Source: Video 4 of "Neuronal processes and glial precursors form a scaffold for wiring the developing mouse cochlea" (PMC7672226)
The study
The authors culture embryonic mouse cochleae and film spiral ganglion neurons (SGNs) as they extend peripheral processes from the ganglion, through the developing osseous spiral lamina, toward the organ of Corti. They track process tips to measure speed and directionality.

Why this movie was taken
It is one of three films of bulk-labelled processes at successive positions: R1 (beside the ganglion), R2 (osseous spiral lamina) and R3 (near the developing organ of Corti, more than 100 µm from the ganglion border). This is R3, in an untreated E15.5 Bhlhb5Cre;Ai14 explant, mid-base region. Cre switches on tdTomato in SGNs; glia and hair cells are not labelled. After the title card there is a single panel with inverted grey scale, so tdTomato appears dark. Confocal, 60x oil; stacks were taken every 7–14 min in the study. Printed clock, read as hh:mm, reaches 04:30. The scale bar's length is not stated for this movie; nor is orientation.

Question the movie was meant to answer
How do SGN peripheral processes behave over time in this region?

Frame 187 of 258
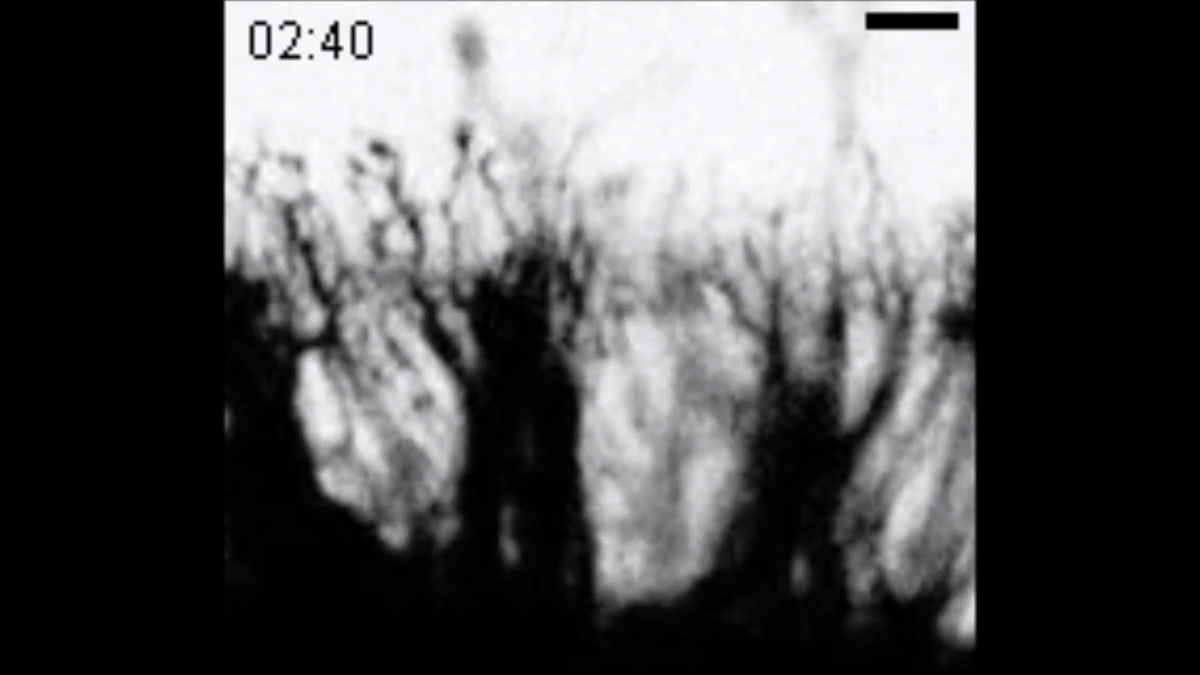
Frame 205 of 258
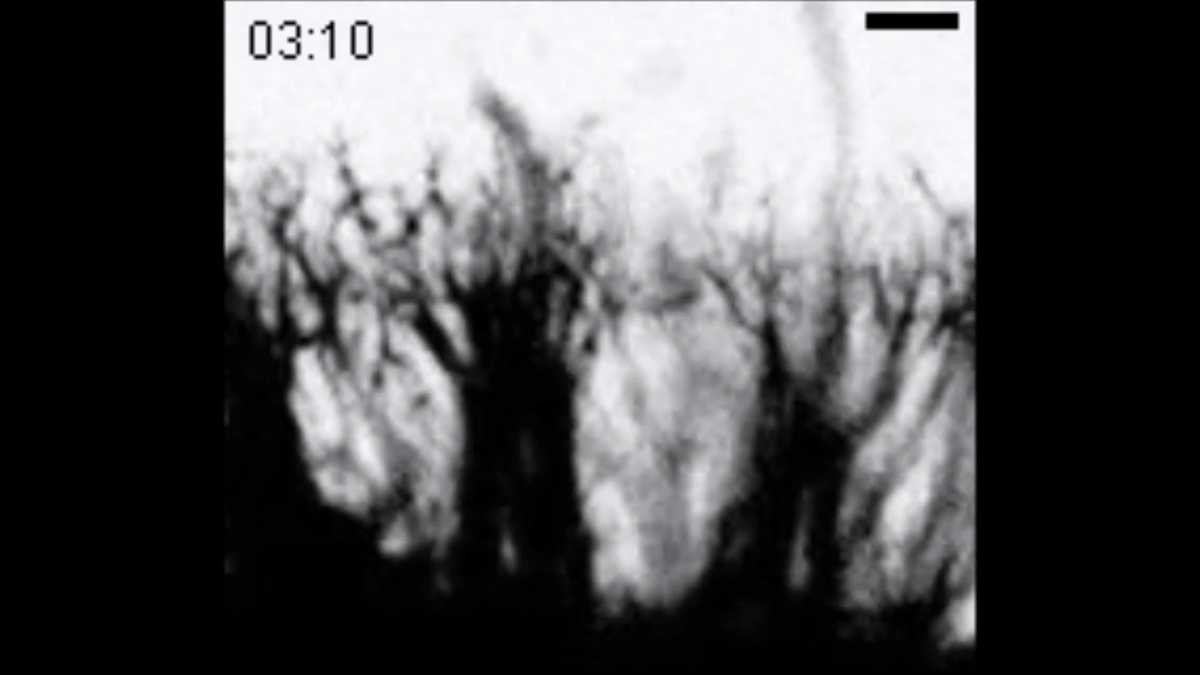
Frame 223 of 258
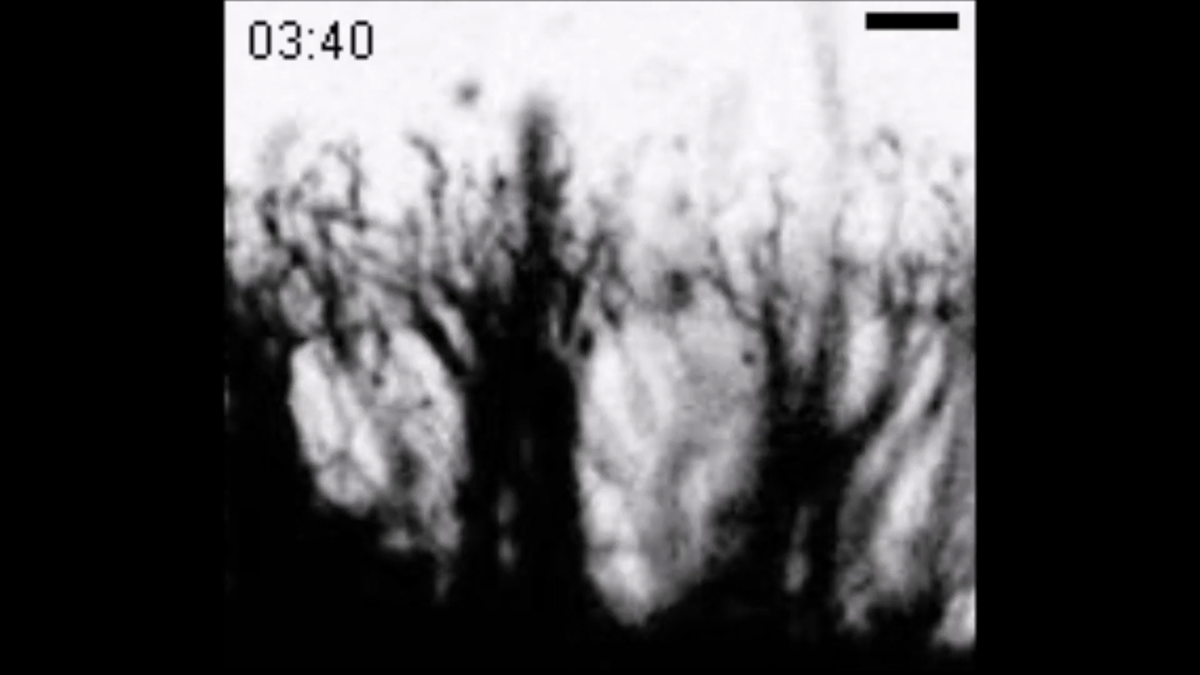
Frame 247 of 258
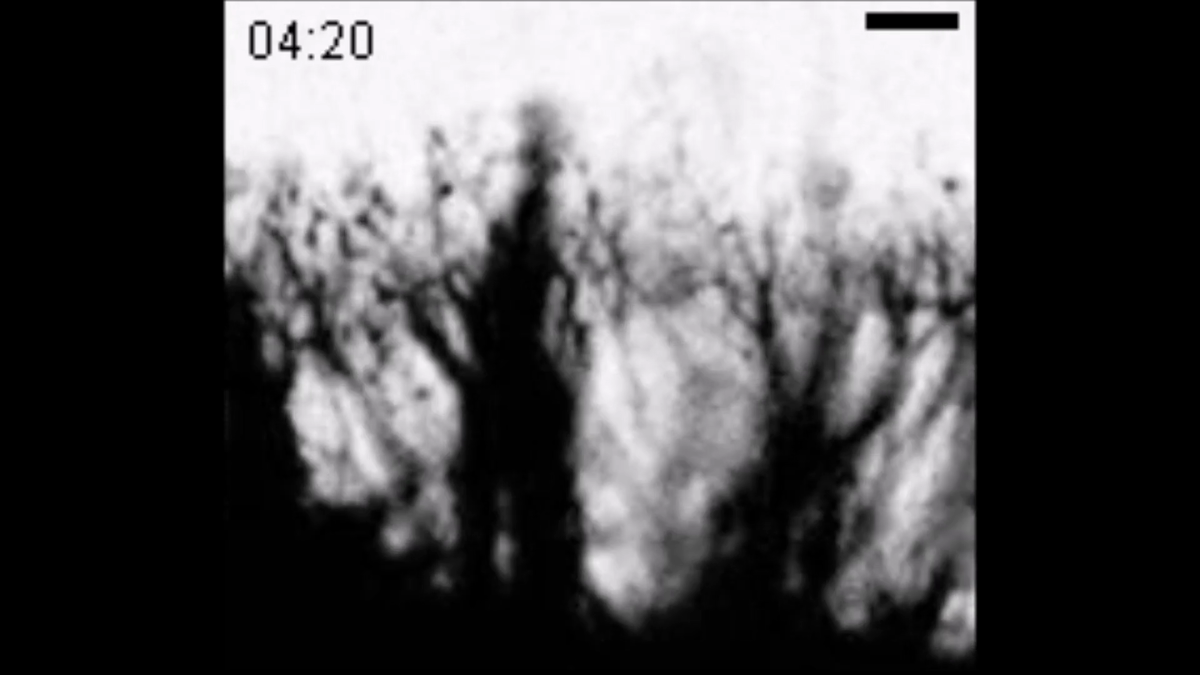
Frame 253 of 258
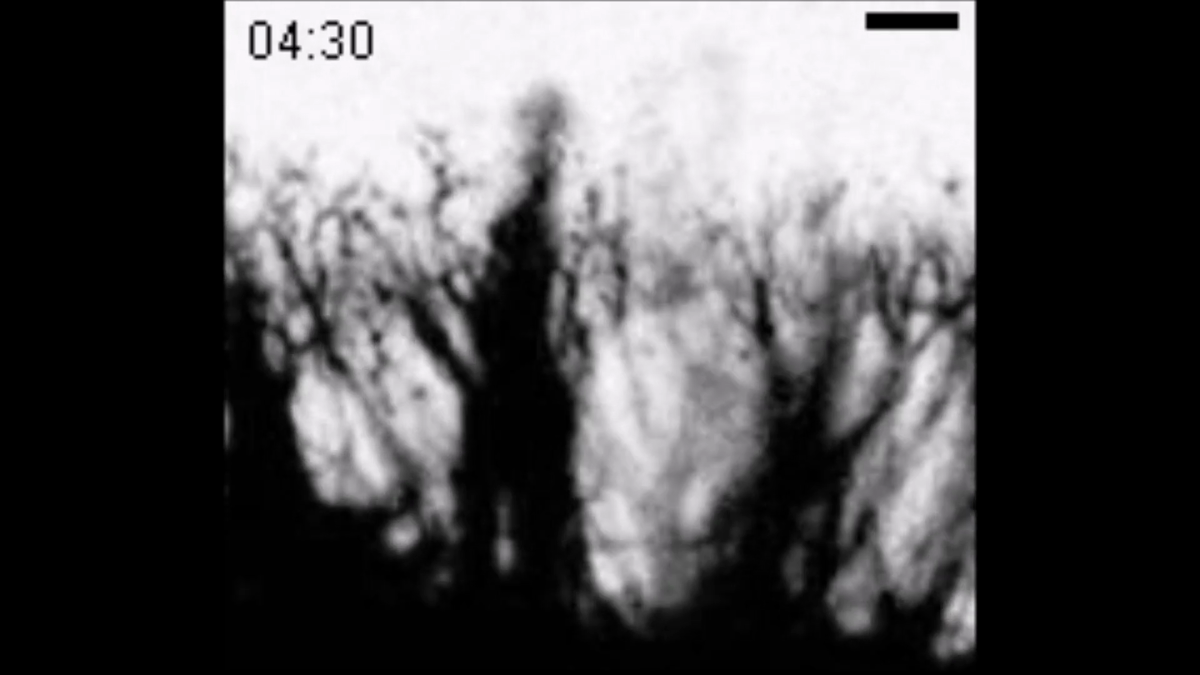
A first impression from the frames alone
A multi-neurite column rises from one fascicle, swings upright and fills from its base into a wedge. Frames: at 03:00-03:10 an oblique tapered process leaves the central fascicle. By 03:30 an upright, dense column stands there, much thicker than any single process. From 03:50 to 04:30 its reach changes little while its base broadens into an asymmetric wedge, spreading mostly toward the left-hand front. No other fascicle does this in the film. Inference: followers may recruit onto a pioneer scaffold and zipper together, so that a new length of fascicle is built by thickening from the base rather than by tip advance. The oblique-to-upright change could mean that the first scaffold lost its distal hold and was pulled straight. The alternative is a bundle rising into the imaged depth.

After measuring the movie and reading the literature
Nerve fibres appear to gather into a column
In one film of the embryonic mouse inner ear a thick column of nerve fibres appears within about 40 minutes and then widens at its base, and one column of similar shape appears in a second film from an earlier stage; the fibres are probably bundling together, but a bundle tilting into the imaged depth cannot be ruled out.

The question of depth cannot be settled from these films, which show one projected plane per time point, and two tests came out against the first reader's mechanism. I put those first.

Long processes ahead of the front are usually not followed by a column: 1 of 3 positions in this R3 film was, and by eye about 1 of 6 shafts in the R1 film. So the slanting process is not shown to be a pioneer scaffold. And while the base broadens, total local signal does not rise (121 to 114), so continued arrival of followers is not shown either.

What is seen is a single column, on the central fascicle of the R3 film. Its dense edge advances by about 100 pixels between 170 and 230 minutes, and local signal nearly doubles, with little drift and steady display levels. None of the other positions scanned does this. After 220 minutes the faint tip stays put while the base doubles in width by moving its left edge only. The swing is not resolved: slanting and upright strands coexist at 180 minutes.

Of two other bulk-labelled films, one (R1) also forms a column, with signal rising from 49 to 205 beside a nearly flat control. It widens on both sides and its tip falls back, so the one-sided base is not repeated. In R2 a column is present from the start and becomes slender.

My best explanation is that neurites gather into a new stretch of bundle (about 50%). For it: separate strands at 190-200 minutes give way to fewer, from 27 to 12 over twelve row bands, and the base changes shape on one side. Against it: mean width hardly changes, and saturation may hide strands. The main rival (about 35%) is a bundle tilting into the imaged depth: the tip is blurred, its density fluctuates, and contrast in the column falls. Unlabelled glia could also be the cause.

The source paper tracks tips in this film and proposes fasciculation of followers on leaders, without describing this column. The nearest mechanism paper I opened shows shaft zippering of olfactory axons in culture; the nearest ear paper shows pioneer scaffolds in zebrafish. What is left as new is two columns seen forming in cochlear explants, one per film, mechanism untested. Raw stacks of both would decide it: constant thickness moving through depth would refute bundling.

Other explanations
1. An existing bundle tilts or moves into the imaged depth (about 35%). For: the tip is blurred; tip-core darkness goes 119, 77, 65, 95, 106 from 230 to 270 min; the dense end retreats at 240-250 min while a faint tip remains; width changes little as it darkens; the contrast measure in the column falls from 1.4 to 0.7. Stacks were 50-100 µm deep with 2-5 µm steps. Against: one-sided widening at the base, separate strands seen at 190-200 min, and a second column in R1, although R1 shares the same ambiguity. The neighbours' contrast also falls slightly (left 1.4 to 1.2, right 1.1 to 0.9), so a small general focus change is not excluded.

2. Gathering onto unlabelled glial precursors as the main cause (about 10%). The paper shows processes growing within glial chains; glia are invisible here, so this is untested.

3. One thick process or large growth cone (about 5%). Against: base 45-80 px wide, compared with a median of 16 px for thin processes and 22-28 px for the blurred right shaft. Near the tip (27-47 px) width does not exclude it.

4. Drift or display artefact: unlikely.

'Pulled upright after losing its hold' is not supported: oblique and upright strands coexist at 180 min.

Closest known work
PMC7672226 (source, opened): same movies, and the general model of followers fasciculating on leaders and glia. Left as new: one R3 and one R1 column seen forming in bulk label.

PMC5478281 (opened, passages), the nearest on mechanism: mouse olfactory axons in explant culture bundle progressively by shaft zippering, governed by adhesion and tension, in recordings of hours. Same: loose neurites forming thicker bundles. Differs: flat culture with individual shafts resolved; zippering is shown there and only inferred here.

PMC13753874 (opened, passages): zebrafish inner-ear pioneers form a scaffold and projections progressively fasciculate. Differs: fish, with photoconversion and ablation.

PMC4566076 (opened, passages): time-lapse of SGN processes in mouse explants at E15.5-E16.5, with retraction. Differs: sparse label, no bundle assembly in the passages read.

PMC4699001: search opening only. Coate et al. 2012 on radial bundle fasciculation is cited in PMC4566076 but was not found and not read.

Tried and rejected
Drift: rejected (one lateral value near 10 px in the left island only). Display step: before the event only. Horizontal banding: only the broad front gradient. Contrast measure: divided by mean darkness, so it cannot separate blur from filling. Edge gradients: similar throughout, undecided. Strand merging across all rows: strand count falls but rms width hardly changes, so my first claim of zippering was narrowed. Pioneer link: 1 of 3 in R3 and 1 of about 6 in R1, so it is no longer offered as the explanation. 'No other fascicle does this' holds within R3, but a column also forms in R1.

